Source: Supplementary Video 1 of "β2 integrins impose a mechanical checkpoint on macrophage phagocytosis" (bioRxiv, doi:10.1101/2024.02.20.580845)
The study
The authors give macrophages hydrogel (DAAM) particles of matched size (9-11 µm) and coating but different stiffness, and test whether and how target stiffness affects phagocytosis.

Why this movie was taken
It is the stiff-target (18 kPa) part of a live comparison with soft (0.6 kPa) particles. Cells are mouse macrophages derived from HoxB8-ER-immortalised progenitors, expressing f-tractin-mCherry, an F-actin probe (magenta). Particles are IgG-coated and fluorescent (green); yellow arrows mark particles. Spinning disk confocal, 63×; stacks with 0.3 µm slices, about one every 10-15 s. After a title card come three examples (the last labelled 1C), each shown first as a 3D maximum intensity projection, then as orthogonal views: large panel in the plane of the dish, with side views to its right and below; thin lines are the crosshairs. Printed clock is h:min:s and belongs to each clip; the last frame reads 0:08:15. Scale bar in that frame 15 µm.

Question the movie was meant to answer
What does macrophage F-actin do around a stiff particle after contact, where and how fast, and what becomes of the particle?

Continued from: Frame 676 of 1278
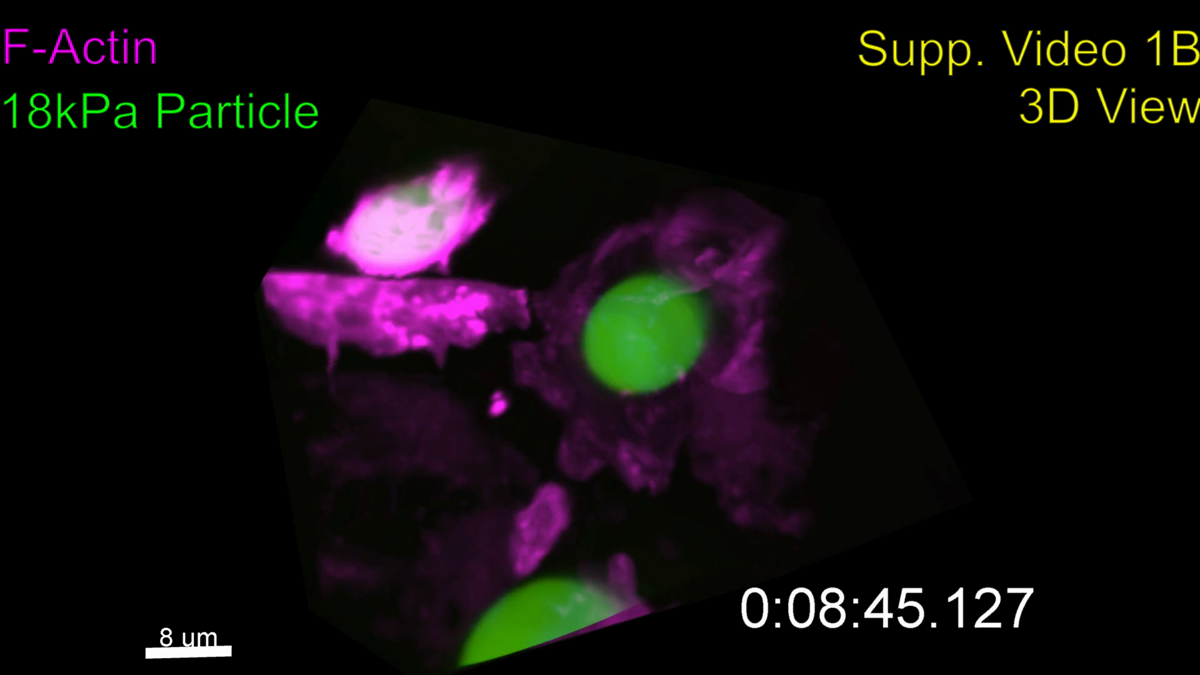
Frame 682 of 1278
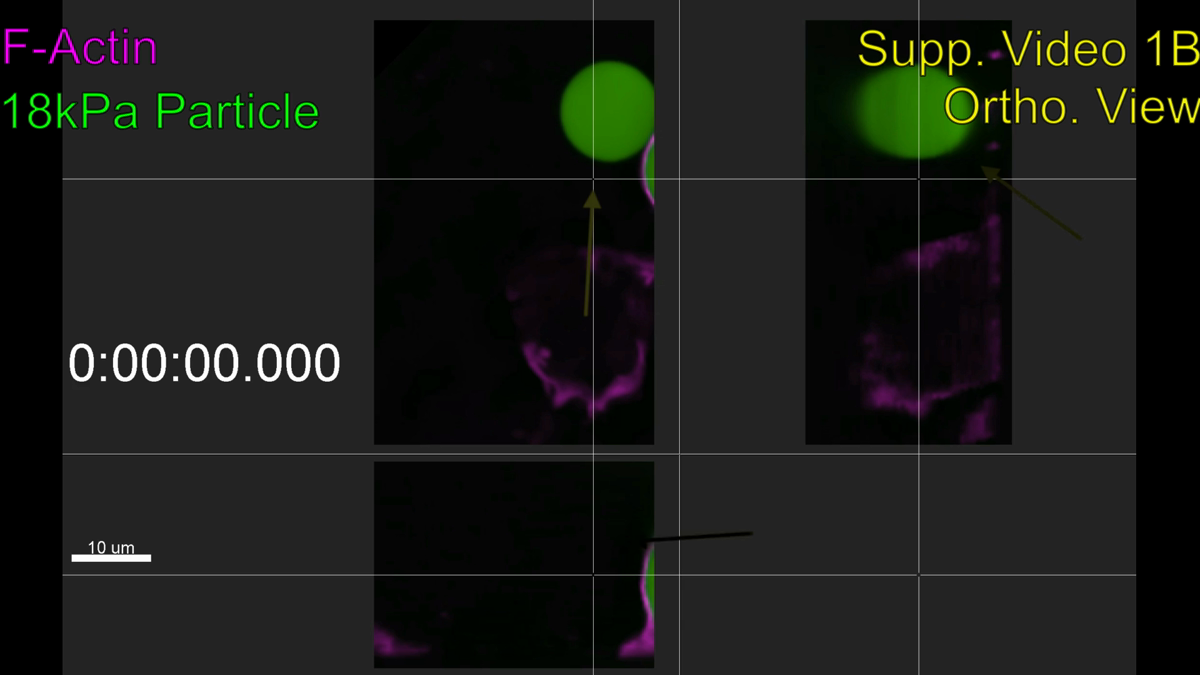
The clock has restarted, so this is the second clip's opening moment in section, before the transfer. The neighbouring macrophage is poised near the target but not yet gripping it. Its cell body, about 17 µm tall, has an F-actin cortex around a dark interior and a ruffled side facing away from the nearest bare sphere. At mid-height about 11 µm separates them, but a thin F-actin line at the dish reaches beyond the cell body toward the sphere, probably a searching lamella.

That sphere is round and lacks F-actin in both cut planes. Another particle, cut by the volume's edge, is closely lined by bright F-actin that broadens into a foot on the dish, probably part of the first macrophage. This fits the lobe with its own particle signal in the projection: at this moment the first macrophage's actin is committed to a second target beside the contested one. Its own contact with the contested sphere, and so the tug-of-war, probably begins later.

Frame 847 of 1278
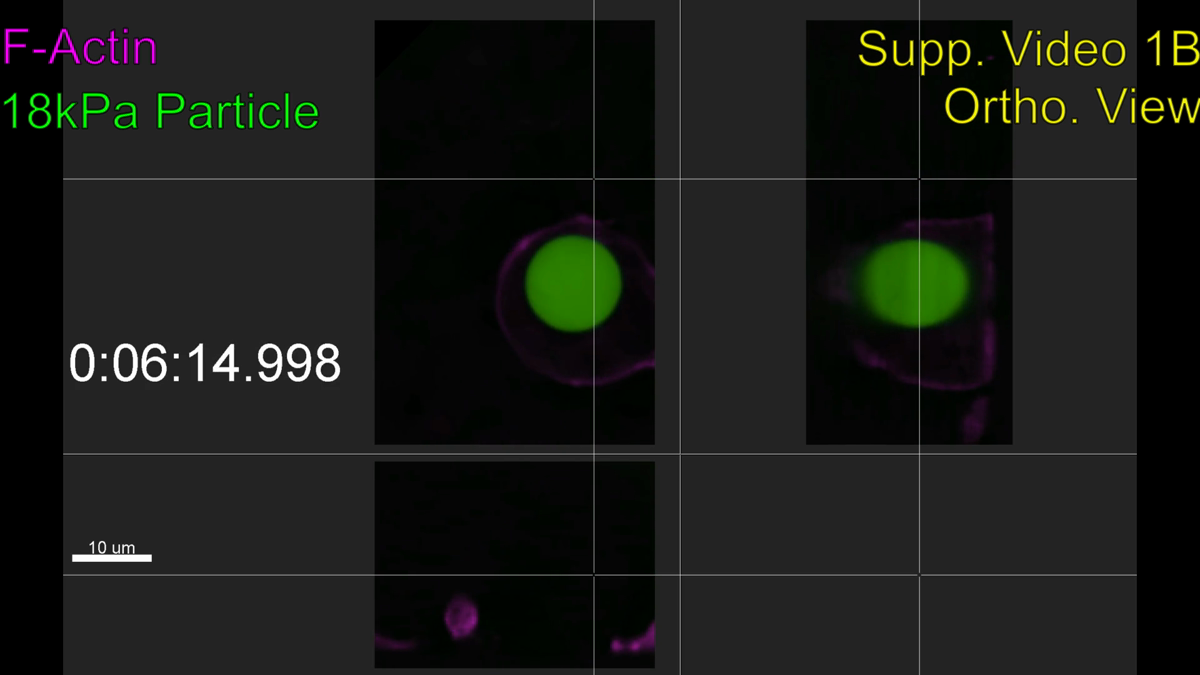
The neighbouring macrophage captures the sphere against a real competitor, and the sections show it wrapped rather than merely overlapped. By 0:45 the sphere has moved about three-quarters of its diameter toward this cell, yet a small gap remains at mid-height, so a thin lamella may have pulled it or it may have drifted. It then moves back by about a third of a diameter by 1:45, as the first macrophage's bright F-actin foot pushes beneath its flank at the dish. The second particle that this first cell was lining has meanwhile left the volume.

From 2:15-2:30 a thin F-actin plate lines the neighbour's contact, probably Arp2/3-driven assembly beneath engaged Fcγ receptors. By 3:00 its edges curve up as a cup; at 3:15-3:30 both cells' F-actin touches the sphere on different flanks, confirming the contest. By 3:30 the neighbour's arms pass the equator, by 4:00 F-actin caps the far pole, and by 4:30 cytoplasm surrounds the sphere at mid-height. The basal plate has vanished, leaving mainly outer cortex.

By 6:15 cell and cargo have retreated together, the sphere deeper and largely free of F-actin. That strongly suggests internalisation and actin shedding, although its faint top leaves sealing unproven. The particle stays round throughout.

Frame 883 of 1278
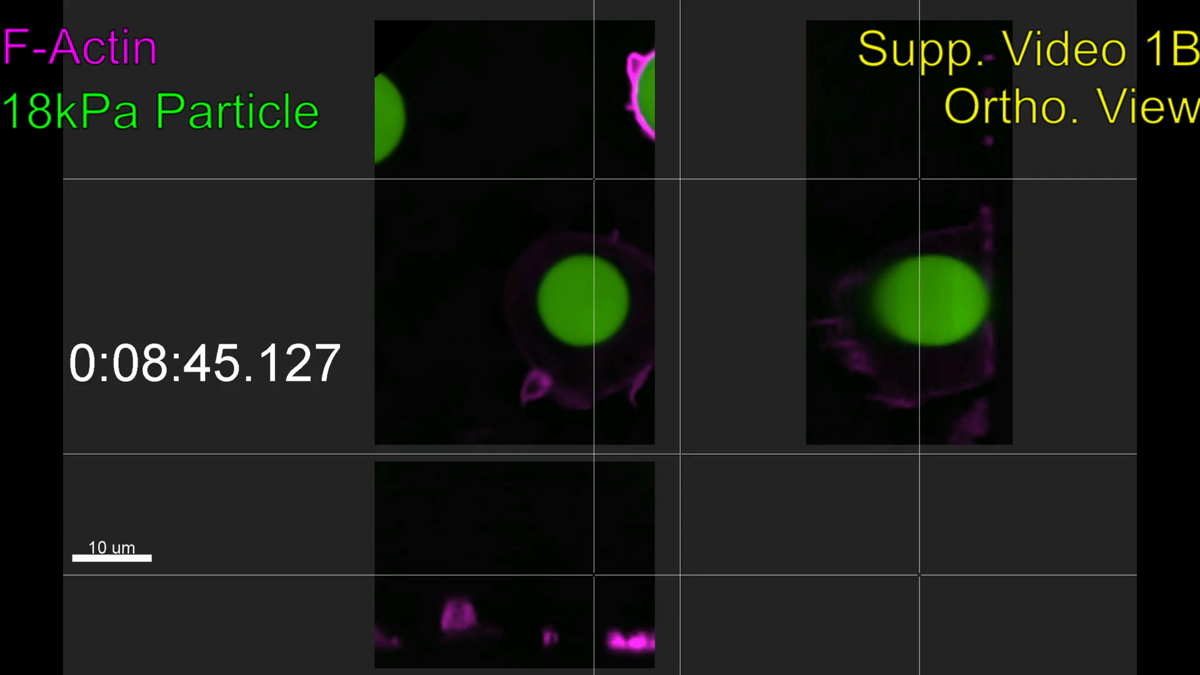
The neighbouring macrophage now handles its sphere as internal cargo, lowering it about 2 µm until its blurred side-view edge meets the cortex at the dish. No F-actin shell returns around it. In section, folded F-actin cortex appears above the particle, clearly at 6:45 and 8:45, with a gap between them, making a sealed phagosome more likely. Gravity, cortical tension or motor transport could explain the sinking.

Assembly instead shifts to the cell's outer edge: a cortical patch flares at 8:00, moves upward by 8:30 and gives way to ruffles and a looped fold by 8:45. The 8:30 streak I placed over the particle is therefore probably this cortical ruffle.

Meanwhile, dense F-actin closely lines the visible arc of the newly arrived particle, confirming genuine wrapping; a bare sphere that appears at 8:45 has none. Beside it, bright dots lie at dish level, favouring podosomes over vesicles in this cell.

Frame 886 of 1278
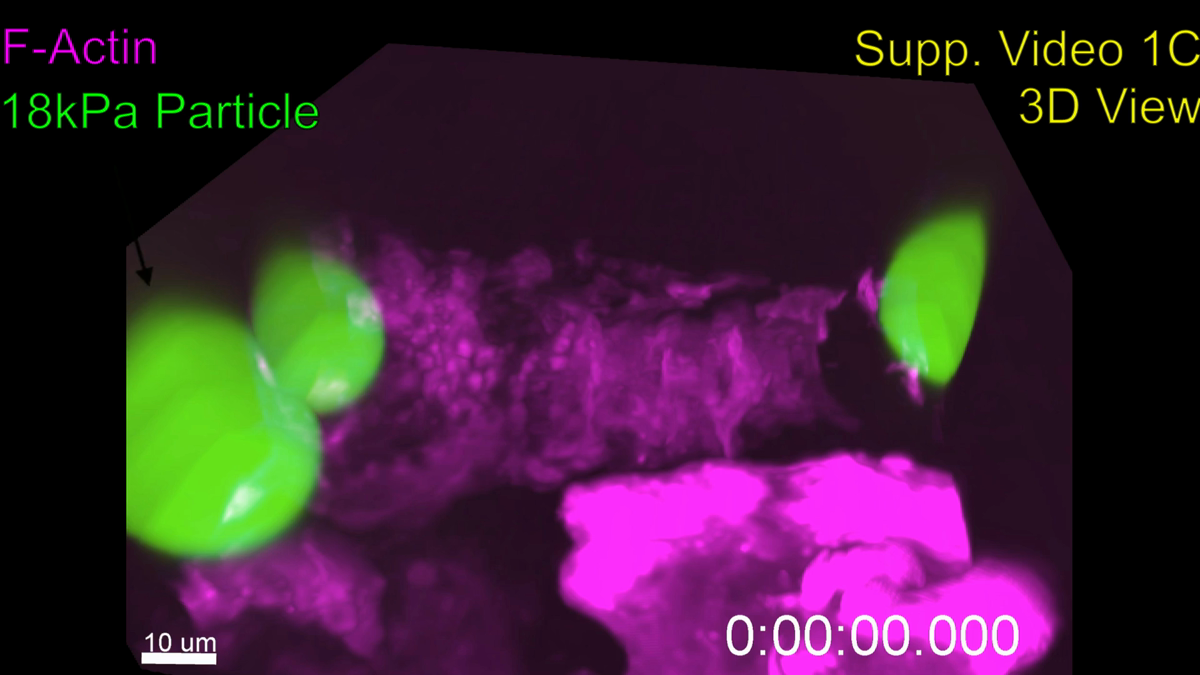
A third group of macrophages opens the last clip, with the target particles largely uncovered. A long, thin stretch of F-actin-rich material, roughly 70 µm if it is a single cell, spans the gap between two particles at one end and a third at the other. Its transverse folds are probably dorsal ruffles, Arp2/3-built membrane that could supply a cup. At the two-particle end it carries closely packed, rounded bodies of 1-2 µm, which may be podosomes or probe-filled vesicles; sections should help separate these.

No broad actin belt surrounds the arrowed particle. Small pale patches on it and its neighbour could be first F-actin contacts, but rendering highlights could look similar. The third particle does have small F-actin tags at its surface, separated from the cell's end by a dark gap, so thin protrusions or another cell may be touching it.

The nearby saturated cell probably expresses more f-tractin, so its brightness does not show stronger actin assembly.

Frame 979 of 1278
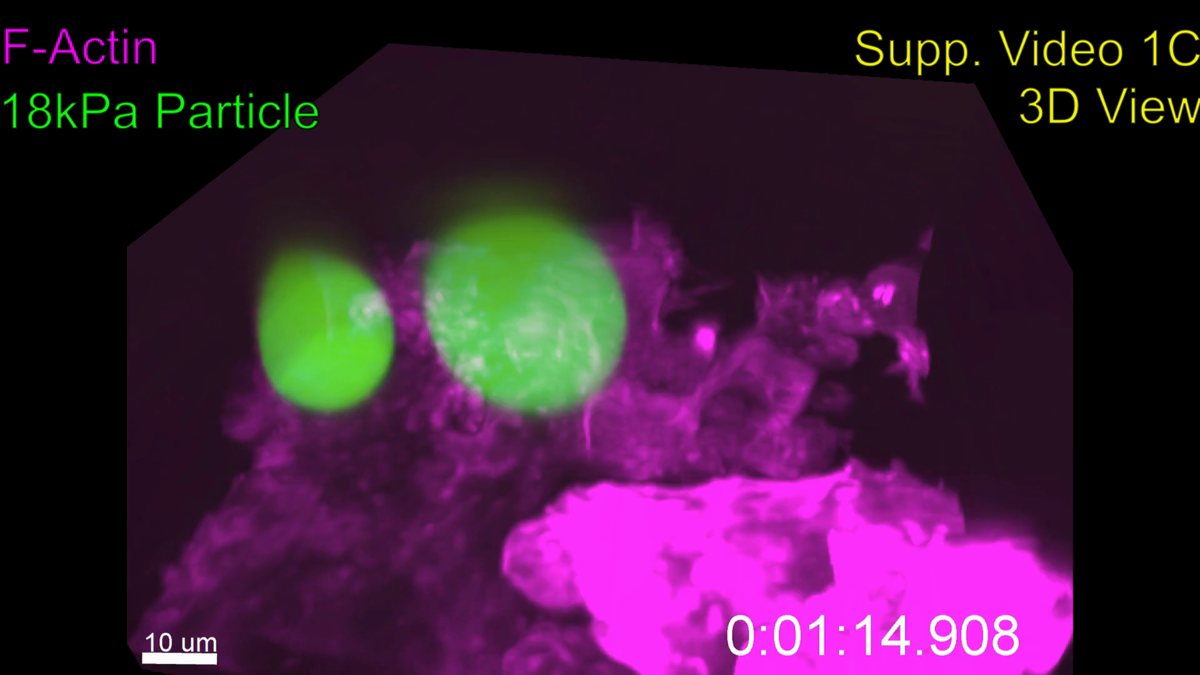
The elongated macrophage gains a target: the arrowed particle arrives over its mid-region and F-actin curves across it by 1:15. The particle moves about half its diameter in the first 15 s and roughly another diameter in the next minute, much faster than the first clip's cup advance. It probably rolled or drifted in loosely tethered before being gripped, because the far particle vanishes from the volume within the same 15 s. That one's F-actin tags stay behind, so any hold was weak.

The curved strands are probably early cup actin or ruffles, but the spots on the near side overlap the earlier dot cluster and may show through the particle. Sections must confirm wrapping.

The second particle keeps only its small, speckled F-actin patch, which suggests stalled engagement; its lower pale patch disappears as the arrowed particle leaves, so that was probably overlap. Meanwhile, the elongated cell's folds give way to lobes.

Particles of 9-11 µm measure far larger against this perspective view's bar, so my 70 µm estimate was probably too long.

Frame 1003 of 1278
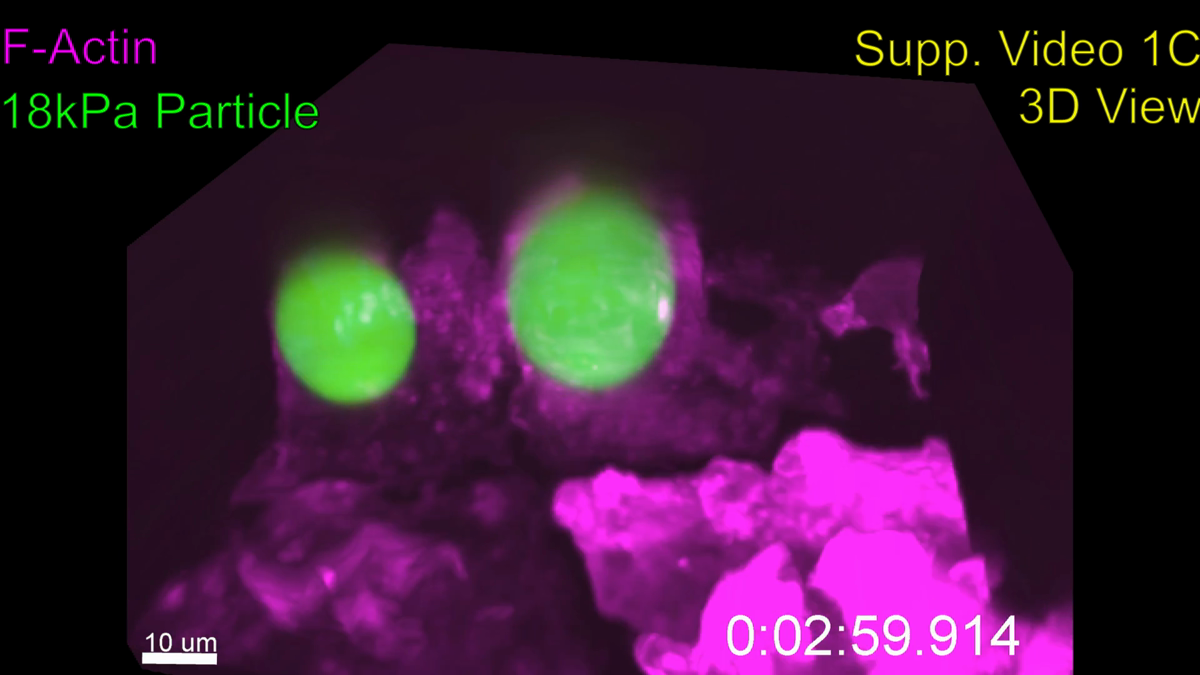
The elongated macrophage now cups the arrowed particle from its own side, sending F-actin to the far pole in about 90 s. Ragged patches on the lower face at 1:30 become a slanting front across the sphere by 2:00, then a band nearing the far side at 2:15; by 3:00 F-actin fringes the top. Half a circumference in that time implies roughly 10 µm/min, about twice the first clip, though sealing is unproven.

Behind the front, general coverage thins while one base focus flares from 2:00 to 2:45 and vanishes by 3:00, probably local reassembly. The cell's folds smooth into a sheet by 2:00, which may have supplied membrane. The wider outline at 1:15 probably reflects movement during the stack, not squeezing.

The particle's shift uncovers the dot cluster, so its near-side spots were probably overlap, as I suspected. The second particle is not inert: a broad F-actin band lights up across its lower half at 1:30-1:45, shrinks by 2:00 and is gone by about 2:30, leaving only its small speckled patch. A burst without an advancing rim is hard to square with a simply stalled, passive contact; it could be a failed advance or late actin on cargo already taken in.

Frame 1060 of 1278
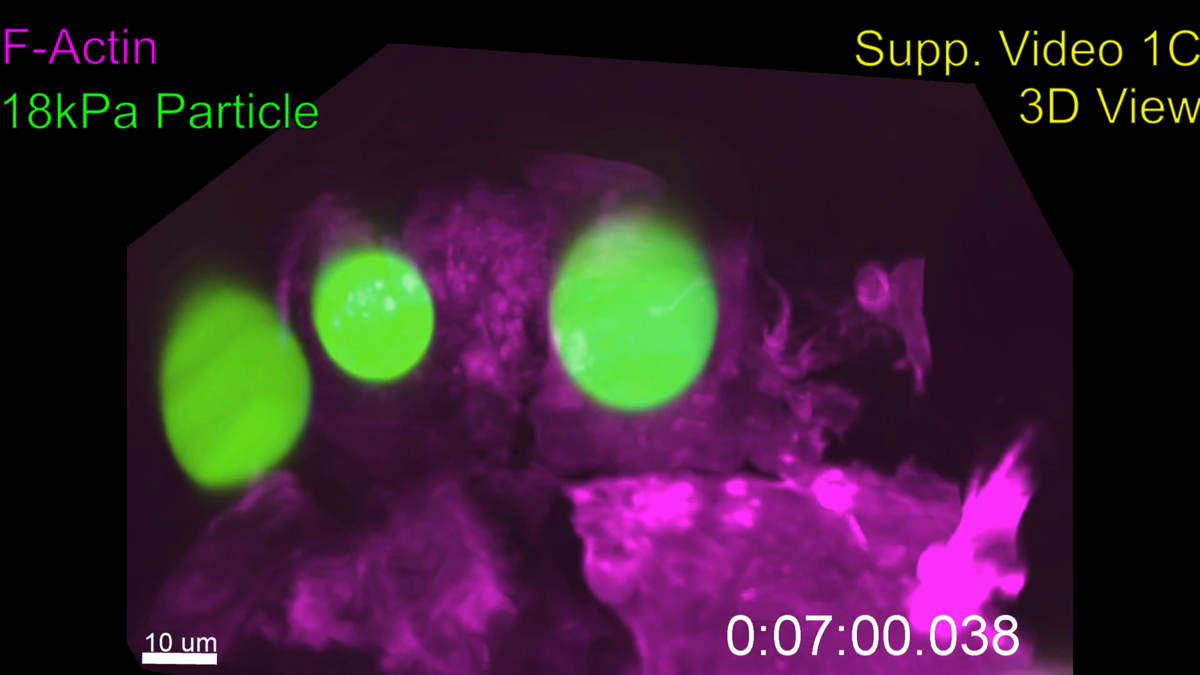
With the cup mostly in place, the elongated macrophage fires two separate bursts of F-actin around the arrowed particle. The first appears at the base by 4:15, peaks at 4:30 over about 40% of the visible surface and is almost gone by 5:00. The second peaks at about 5:45-6:00, starting on the upper flank facing the dots, and fades by 6:15. During the first the particle moves several micrometres away from the patch, so polymerisation may push the cargo. In other macrophages a brief F-actin accumulation has been seen on hydrogel phagosomes after uptake (PMC8585483), but folds above the particle leave closure uncertain here.

The cell meanwhile withdraws its spread far end: thin strands remain at 4:45-5:45, probably retraction fibres, replaced by ragged folds at 7:00. Beyond it, another cell's fragment forms a small F-actin ring, possibly a macropinocytic cup.

The second particle gains no actin belt, yet it shrinks by roughly a tenth in width and brightens, as a hydrogel does when it loses water. That suggests it is compressed inside the cell rather than stalled outside. A newly arrived bare particle beside it is larger and dimmer and shows no clear F-actin coat, so contact has not yet triggered a visible cup.

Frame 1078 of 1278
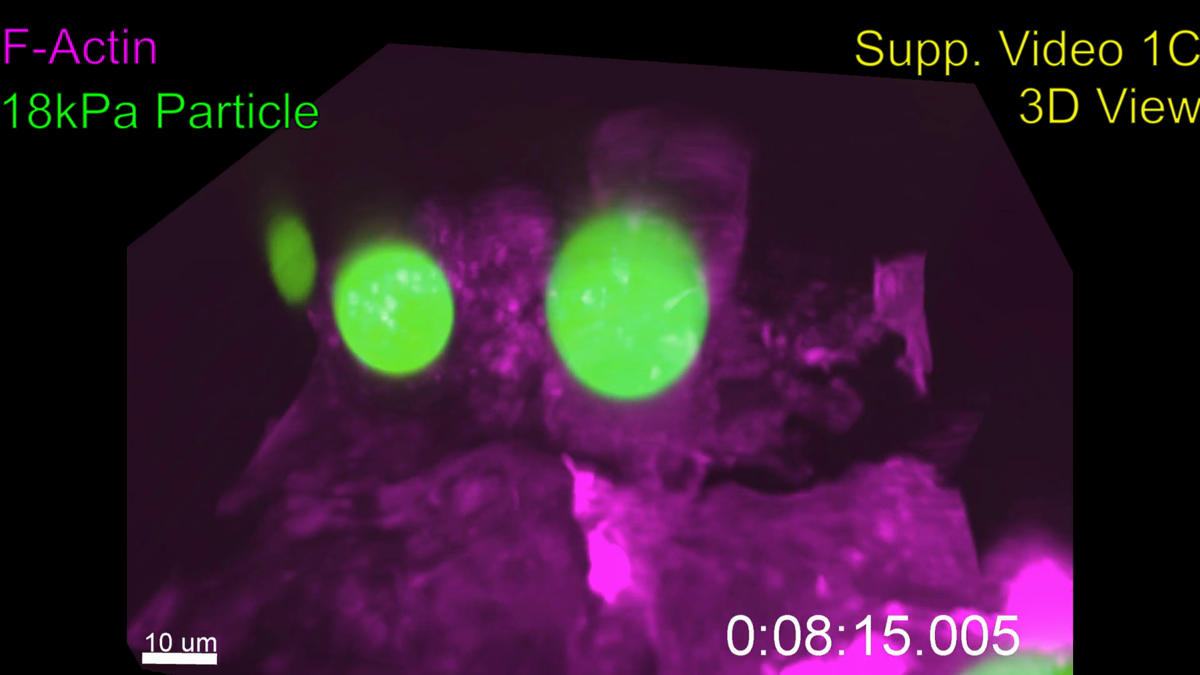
The elongated macrophage raises a tall F-actin-rich sheet beyond the arrowed particle while most of the remaining actin on the particle fades. Low folds at 7:00 grow from 7:30 into lobes, then a broad curtain by 8:15. This is probably a protruding ruffle built by renewed Arp2/3-driven assembly, but it could also be excess cup membrane, so closure stays unproven. The base patch disappears by 7:30, leaving scattered spots and short streaks, as expected of actin shedding. The particle keeps its place and shape.

The second particle shows more F-actin spots, briefly including its lower margin at 7:44, but still no advancing belt. It stays small and bright, which fits cargo already enclosed better than a contact waiting to advance. The newly arrived particle passes beside it and moves progressively out of the volume without an F-actin coat, showing that proximity alone did not secure capture.

The small F-actin ring collapses into its strip by 8:00, consistent with a transient ruffle; no internal vesicle is visible to support macropinocytosis.

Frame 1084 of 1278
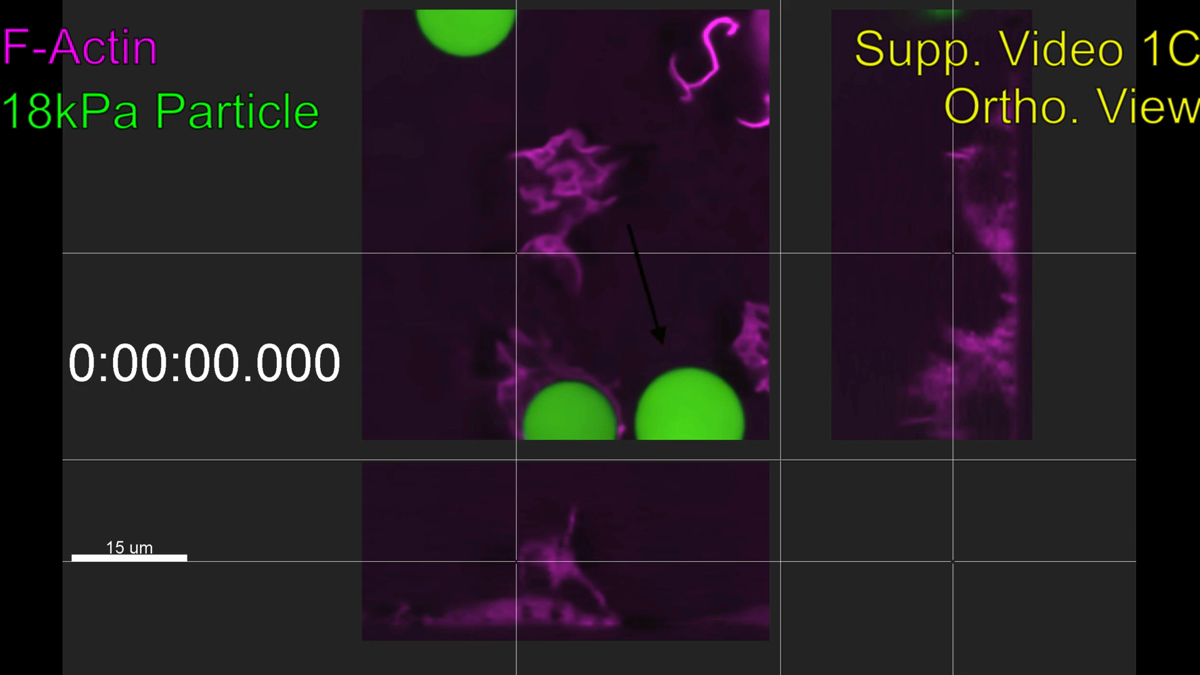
The section returns to the last clip's start, before the arrowed particle moves onto the elongated macrophage. This target is not yet gripped at this level: its visible arc has no F-actin, although neither side view crosses it, so a contact lower down could be missed.

The macrophage is thin, about 3 µm tall where cut, yet raises branching F-actin folds to roughly 10-14 µm above the dish. The folds I called dorsal ruffles are therefore tall membrane sheets, probably built by Arp2/3 and able to meet a particle high on its side or donate membrane. Dark, rounded spaces in the flat base suggest vesicles or vacuoles, but do not identify the dots.

The second particle is bordered by a thin F-actin line along much of its visible arc, slightly off its surface, with ragged folds on one side. It may already be mostly enclosed at the clip's start and past its actin-rich stage, which fits its shrinkage in the projection better than stalled engagement.

